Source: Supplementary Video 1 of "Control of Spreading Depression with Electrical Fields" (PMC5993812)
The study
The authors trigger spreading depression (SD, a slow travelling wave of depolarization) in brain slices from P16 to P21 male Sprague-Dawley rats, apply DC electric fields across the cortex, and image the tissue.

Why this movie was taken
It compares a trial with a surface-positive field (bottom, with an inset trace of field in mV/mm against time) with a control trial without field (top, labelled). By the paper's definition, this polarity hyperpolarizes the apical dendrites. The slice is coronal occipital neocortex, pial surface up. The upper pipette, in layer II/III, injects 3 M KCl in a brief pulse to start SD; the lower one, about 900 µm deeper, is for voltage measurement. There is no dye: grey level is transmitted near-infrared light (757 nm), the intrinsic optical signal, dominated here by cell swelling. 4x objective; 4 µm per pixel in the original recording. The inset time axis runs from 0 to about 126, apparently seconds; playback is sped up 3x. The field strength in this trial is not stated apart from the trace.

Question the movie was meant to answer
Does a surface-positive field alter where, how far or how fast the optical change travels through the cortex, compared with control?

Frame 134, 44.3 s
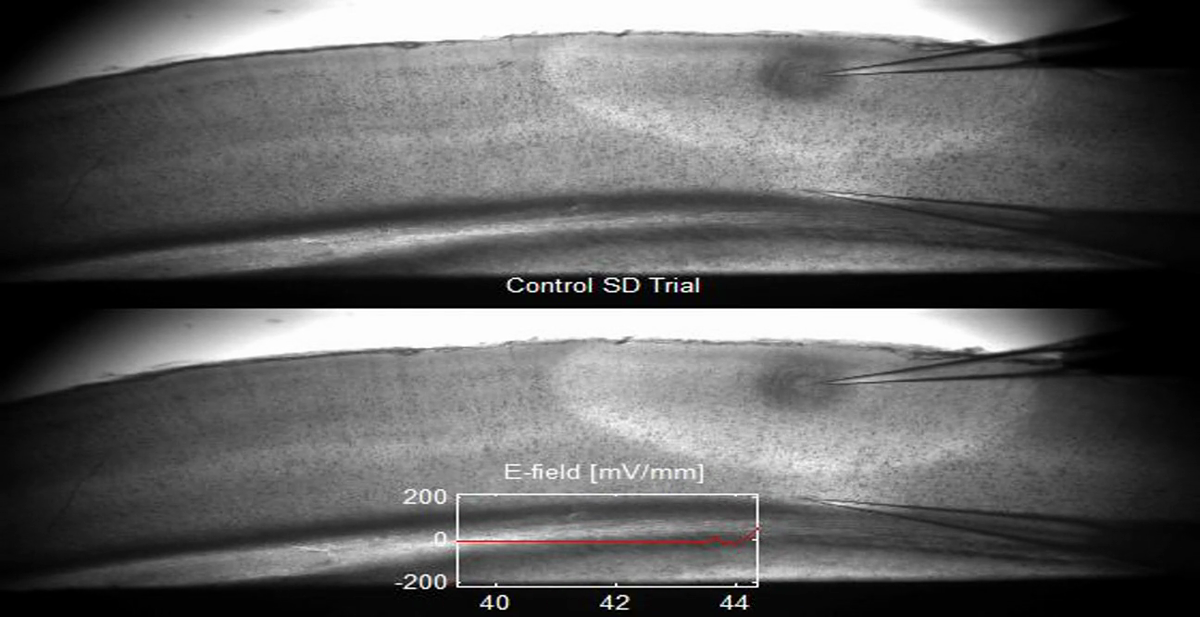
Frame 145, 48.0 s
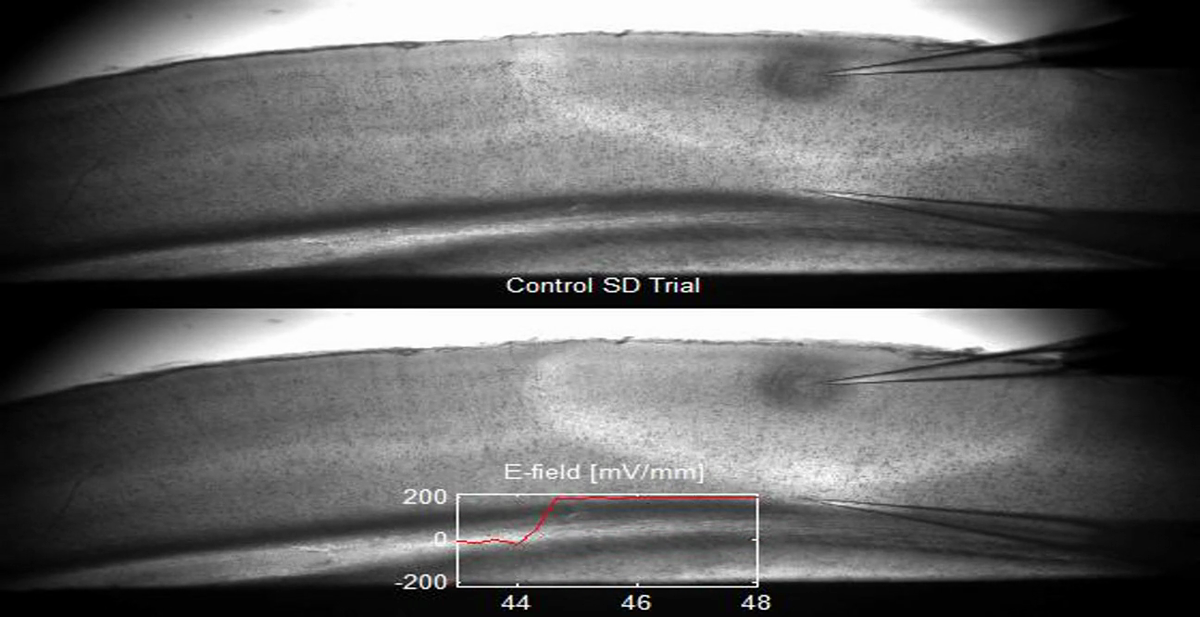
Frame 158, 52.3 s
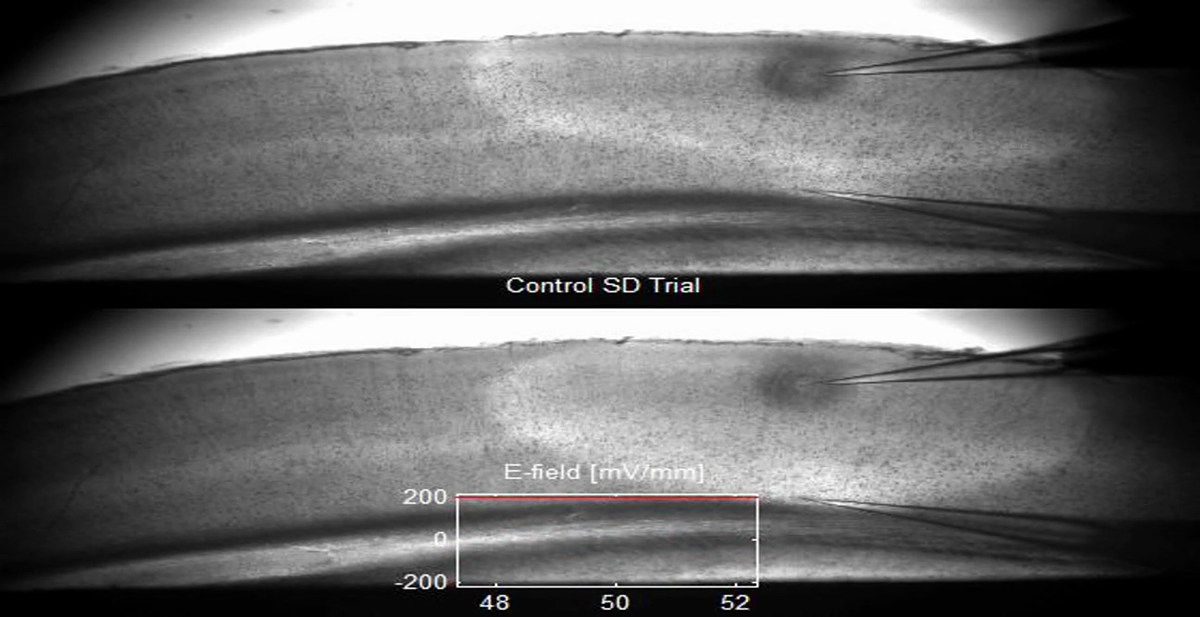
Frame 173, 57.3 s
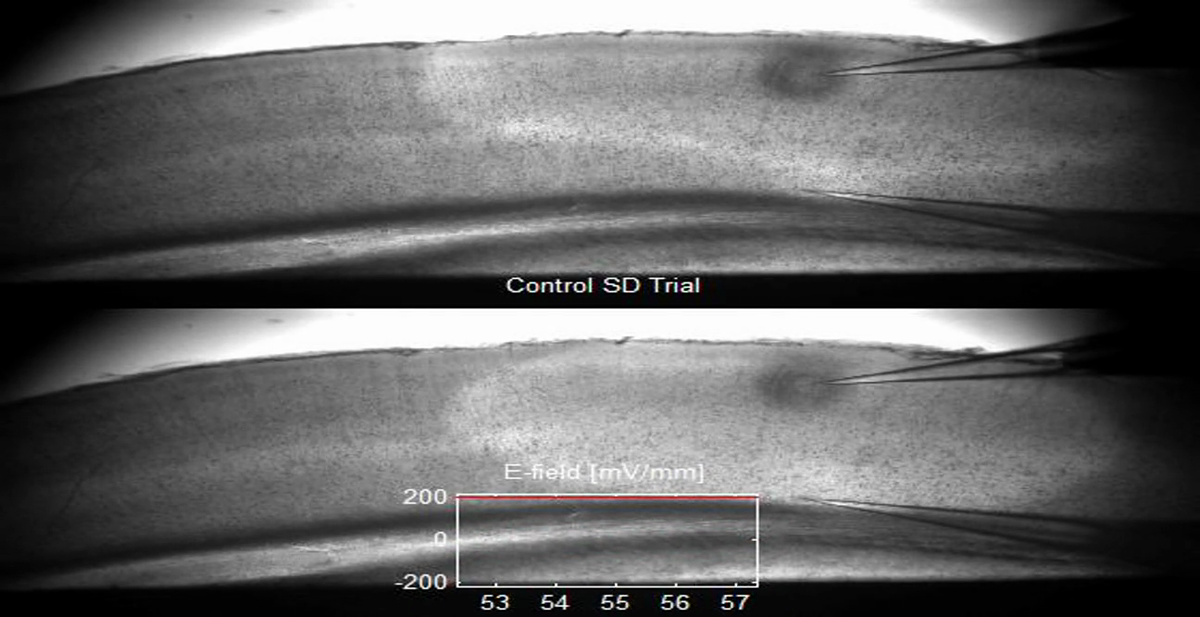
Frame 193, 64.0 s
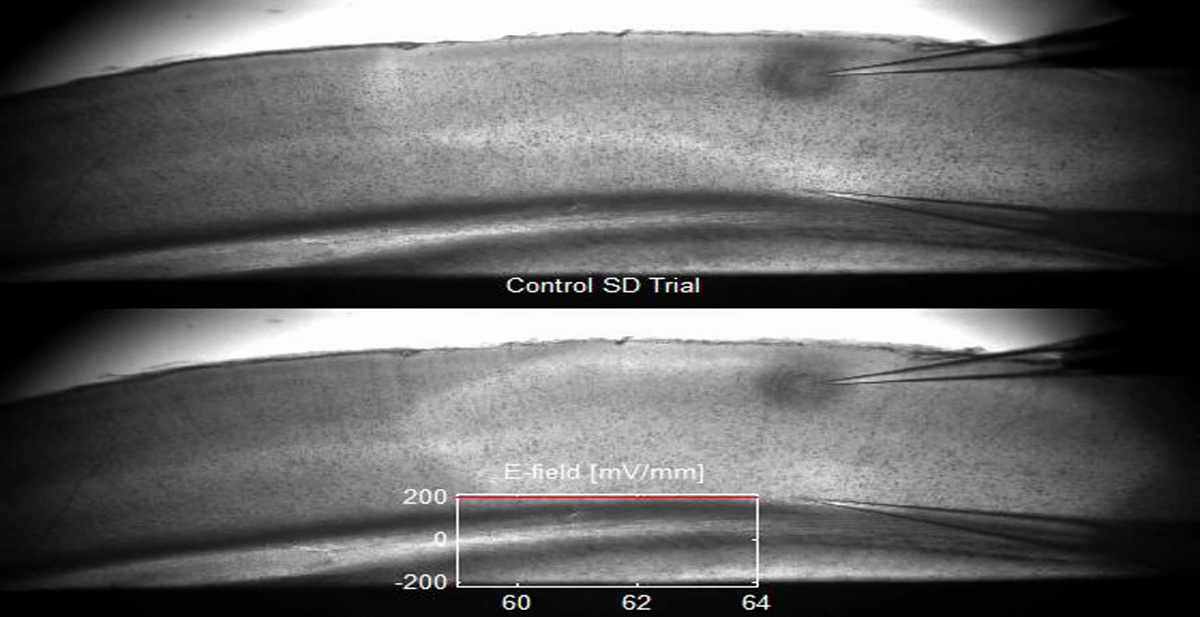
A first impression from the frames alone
The deep wave first speeds up, then slows and apparently fails under a constant field, and release does not rescue it. Seen: deeper layers quicken to nearly 4 mm/min after onset, then the nose slows to about 1.5 mm/min by 73 s, its rim fades, and it creeps only about 0.1 mm between 88.7 and 104.7 s. The trace sits at plateau until about 92.7 s. Control crosses the same cortex at about 3 mm/min, and no front re-enters the wedge after switch-off. A constant field with a changing effect implies a second, time- or distance-dependent process. Inference: losing the superficial source may starve the deep wave, or depolarized deep membranes may inactivate Na+ channels or exhaust glutamate release.

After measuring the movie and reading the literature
Field-driven deep wave speeds up, slows, dies
In one brain-slice trial, an electric field that pushed a spreading-depression wave into the deep cortex first made the deep front run about 1.7 times faster than in the control, then the wave was cut back from the surface downward, slowed and faded about 2.2 mm from its start, with its last weak remnant stopping at about the moment the field was switched off.

What cannot be tested comes first. There is one surface-positive trial, no early release, no current record and no voltage at the nose, so no cause is established here. One measurement also went against the claim of failure wholly under the field: the weak edge in the deepest layers still crept at 0.6-1.0 mm/min until about the moment of switch-off, and stopped within about 3 s of it.

Otherwise the first reader's sequence is there. At field onset the front in the deep half of cortex speeds up. Along its own normal it goes from about 1.2 to 2.0 mm/min while the control stays near 1.2, in both flanks. The 'nearly 4 mm/min' is apparent sideways speed of an oblique front, and the control runs at about 2.4 rather than 3, because the movie is stretched sideways (scale).

From about 60 s, with the field on, the deep front slows to about 1.15 mm/min. Brisk activity ends at 50 s near the surface, about 71 s at mid-depth and about 84 s at three quarters depth, 2.2 mm from the injection. Deep activity falls about 12-fold between 76 and 92 s. No front returns in the following 33 s. Since so little was left at release, the movie does not show whether release could rescue a live wave.

The paper already reports that the wave is forced deep, arrested, and stays arrested after field termination. The speed profile and order of failure are not in its text or three main figures.

My best reading is a retracting wave segment: with the superficial layers blocked, the front has a free end that moves deeper until too little remains. Such retraction in weakly excitable cortex was modelled by one of the authors. Late in the trial the front is indeed slower near the free end, but the deepest band slows as well, which this reading does not require so early.

Two facts keep a second process open. The tissue ahead changes from field onset: superficial layers brighten and then darken, deep layers brighten steadily and stay bright after release, while control tissue is flat. Under the opposite field the deep drift has the opposite sign, but weakly and without a superficial counterpart. And the field is clamped only between two pipettes near the injection; in the published 116 mV/mm example the current rises from about 1.1 to 2 mA, so a constant field at the nose is unproven.

Channel inactivation and glutamate exhaustion cannot be judged from transmitted light. A decisive test would release the field at 60-70 s, when the deep segment is alive, and apply it for varied times before the wave arrives while logging current and local voltage.

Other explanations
(1) The field slowly alters the tissue ahead, or the delivered current rises (about 35%; may act with the above). FOR: a depth-dependent optical drift starts with the field up to about 3 mm ahead, grows for tens of seconds and outlasts the field. The field is clamped by feedback at one pipette pair; in the published 116 mV/mm example the current first falls to about 1.1 mA, then climbs to about 2 mA. The flat trace does not prove a constant field at the distant nose. AGAINST: current in this trial is not shown; the drift may be a bystander, and deep brightening need not mean lower excitability. Video 2 supports polarity reversal only in part: deep drift -1.9% against -0.2% in control, but at depth 0.6-0.7 -2.1% against -1.2%, and no clear superficial counterpart.
(2) Field still supporting the last remnant, so release ended it (about 10%, for the final 0.1 mm only). FOR: break at 90-94 s in the deepest bands. AGAINST: activity was already about 12-fold down by 92 s, and shallower bands broke earlier.
(3) Na+ channel inactivation or glutamate exhaustion (about 5%): transmitted light reports neither.
(4) Local anatomy or field edge (about 4%): control crosses this stretch; the nose is about 1.3 mm from image centre, inside the 4.37 mm electrode if centred.
(5) Lost optical contrast (about 1%): control front is visible there. No voltage record beyond the edge exists to exclude it fully.

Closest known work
Nearest: PMC5993812 (source; opened in full): same arrest and persistence after release; gives one mean velocity per trial. PMC2659426 (Dahlem & Hadjikhani 2009; passages opened): retracting open-ended SD segments in weakly susceptible cortex; same geometry in theory, along the cortical surface, no field. PMC3717144 (passages opened): model waves that break open, shrink and vanish; no layers or field. PMC5736969 (passages opened): laminar spread of anoxic depolarization, no field. PMC10903093 and PMC8700319: titles and openings only. Left as new: the speed-up then slow-down of the deep front, the top-down order of failure, and the optical drift ahead, each in 1 trial. Grafstein's polarization work was not available to open.

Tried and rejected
Steepest spatial gradient tracking locked onto fixed texture and was dropped. Isotropic scale from pipette spacing: would put control near 4.3 mm/min, outside Fig 3b. Acceleration as pure obliquity: rejected, normal speed also rises. 'The wave was already dead at switch-off': narrowed after the break-point fit. Right flank as a time-versus-distance test: leaves view near 65 s. Arrivals near 43 s far ahead of the wave are the field-evoked brightening, not a front.

